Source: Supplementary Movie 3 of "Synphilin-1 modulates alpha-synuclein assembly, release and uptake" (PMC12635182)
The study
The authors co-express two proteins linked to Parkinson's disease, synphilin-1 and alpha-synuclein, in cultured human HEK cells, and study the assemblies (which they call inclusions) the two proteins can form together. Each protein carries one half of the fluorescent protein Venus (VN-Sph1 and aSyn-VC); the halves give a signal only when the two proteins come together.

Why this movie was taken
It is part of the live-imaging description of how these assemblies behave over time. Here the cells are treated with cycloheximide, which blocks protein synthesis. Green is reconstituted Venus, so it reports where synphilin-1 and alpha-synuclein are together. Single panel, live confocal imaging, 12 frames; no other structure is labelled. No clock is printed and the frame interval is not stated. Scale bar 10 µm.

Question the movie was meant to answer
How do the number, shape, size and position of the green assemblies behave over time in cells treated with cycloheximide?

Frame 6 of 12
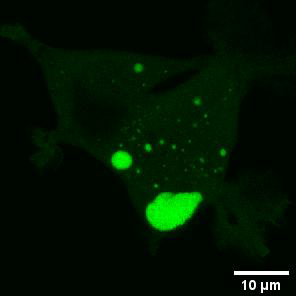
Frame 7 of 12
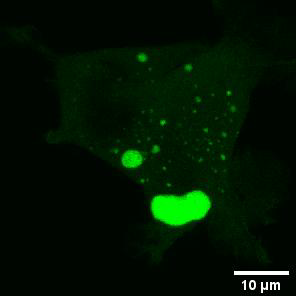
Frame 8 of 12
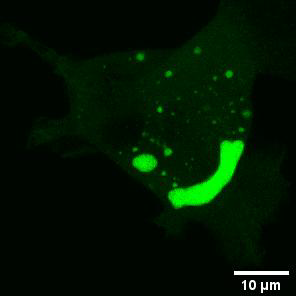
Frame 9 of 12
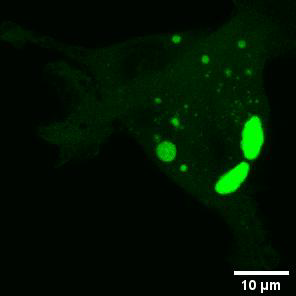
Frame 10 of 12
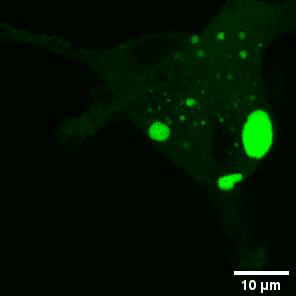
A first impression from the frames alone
A soft assembly is drawn into a rod and breaks in two, possibly by stretching followed by capillary pinch-off. Frames: a compact body of about 11 by 6.5 µm becomes one continuous curved rod 18–19 µm along its curve and just over 3 µm wide (frame 8). It is then two smooth ellipsoids less than 1 µm apart (frame 9), clearly separated by frame 10. Established knowledge: a free liquid cylinder longer than about three times its diameter (about 10 µm here) can break up by surface tension, and one this long should give roughly two drops. Inference: the cell stretches the assembly past this limit and surface tension finishes the cut. This would be a way to multiply inclusions with no new protein. Intracellular assemblies are more often seen to fuse than to be mechanically split. Tearing of a gel, or an out-of-plane link, remains possible.

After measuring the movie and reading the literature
A stretched protein clump splits in two
In one drug-treated cell, a soft protein clump lengthens into a rod and is next seen as two pieces, once in one movie; the authors already show this in their Figure 3C, and the movie cannot tell whether surface tension, pulling by the cell, tearing or another structure caused it.

What cannot be tested comes first. The cause of the split would need fast, unsaturated z-stacks, a label for cytoskeleton, ER or membrane, and more than one treated cell. The movie offers one event in one cell, so nothing here extends to cycloheximide-treated cells in general.

The event itself is real. The assembly, 11.5 by 6.0 µm in frame 7, is one rod about 20 by 3 µm in frame 8 and stays single at thresholds 50-200. In frame 9 it is two bodies 0.66 µm apart, separate at thresholds of 70 and above but joined at 50; by frame 10 they are separate at all of them. 

It is also already published. The source paper's Fig. 3C shows frames 7, 8, 9 and 12 of this cell with an arrowhead at the gap, and the text reports that cycloheximide enabled inclusions to break apart. 

The first reader's mechanism has two parts, and neither is shown. Stretching by the cell is plausible because the assembly lies along the margin and the cell mask is largest in the rod frame. But over 12 frames length does not follow cell area (Spearman 0.15, p 0.65), and the cell runs out of the field. Surface tension is possible because the rod is longer than the limit for a free liquid cylinder, 20.5 against 9.5 µm. But no neck is visible in frame 8, the pieces stay elongated, and photobleaching recovery of these inclusions is incomplete, with a plateau near 0.56. Tearing or cutting by another structure remains open.

Two further details limit the reading. In frame 4 the assembly is partly separated by dim strands and is single in frame 5; it was still joined at low threshold, so this was not a completed split. From frame 9 to 10 the pieces change from 26.0 and 21.7 to 38.8 and 9.0 µm². They may have stayed linked or rejoined. However, projected area varies by up to 23% between neighbouring frames and blur nearly accounts for the gap signal, so tilt or flattening could explain it.

None of the 2 other movies has a rod that splits. In movie 2, whose caption names no drug, small bodies separate from and merge with a large one in the image, so such rearrangement may not need cycloheximide.

Nearest mechanisms in print are splitting of nucleoli in squeezed nuclei and ER-marked fission of cytoplasmic granules. Verdict: confirmed observation, already in the source figure, cause undetermined.

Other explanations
1. Capillary pinch-off, 0.3. For: length 20.5 µm exceeds pi x width, 9.5 µm; smooth ends in frame 9. Against: no neck in frame 8; the rule is for a free liquid cylinder; the pieces stay elongated (aspect 1.5-2.2, frames 9-12); FRAP of VN-Sph1 + aSyn-VC inclusions plateaus near 0.56 (half-time 29.24), and the authors call them gel-like. That FRAP is not stated to be under cycloheximide. 
2. Tearing of a gel, 0.3. For: dim ragged strands in frames 3-4. Against: smooth ends in frame 9, and the frame 4 separation was incomplete. 
3. Cutting by ER, cytoskeleton or a membrane fold, 0.25. For: ER crosses the neck at P-body and stress-granule fission. Against: nothing is labelled here. 
4. Still linked, or rejoined and split again, near frame 9, 0.3. For: the size shift by frame 10 and joining at threshold 50. Against: blur alone nearly predicts the gap signal; tilt or flattening can change projected area, which varies up to 23% in neighbouring frames. Compatible with 1-3. 
5. Two bodies always separate and overlapping, 0.1. Against: no seam in frame 8 at thresholds 50-200; 38% saturation could hide one.

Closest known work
Nearest: PMC12635182 (source, opened): the same event, figured and called fission; nothing new remains in the observation. What is left is description: the sizes, the absence of a neck in frame 8, the frame 4 partial separation and the frame 10 size shift. 
PMC11574006 (opened, passages): nucleoli elongate and undergo fission as nuclei pass constrictions. Same idea of mechanical splitting; nuclear, another condensate. 
PMC10088059 (opened, passages): ER tubules cross the neck at 100% of scored P-body and stress-granule fission events. Same outcome; a cutter not labelled here. 
PMC10431715 (opened, passages): alpha-synuclein condensates in cells, liquid or hardened; no stretch-fission in the passages read. 
PMC3527391 (opened, passages): synphilin-1 inclusions imaged every 2-3 h; no splitting in the passages read. 
PMC10191439 (abstract only): surface tension alone is inadequate for stress granules.

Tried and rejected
Against my earlier reading: (a) cell area and assembly length are not correlated over 12 frames, and the cell is cut by the image border; (b) the frame 4 separation disappears at thresholds 50-70, so it was partial; (c) projected area is not conserved between frames (0-23%), so the equal sum in frames 9-10 is weak evidence; (d) bodies also separate and merge in movie 2, whose caption names no cycloheximide. 
Also: no neck in frame 8; no excess bridge signal beyond blur in frame 9; intensity mass balance abandoned because of saturation; ellipsoid and cylinder volumes too dependent on shape. A threshold, zoom or gross focus artefact does not explain the split. Searches for capillary break-up of inclusions found no direct match (titles and abstracts only).

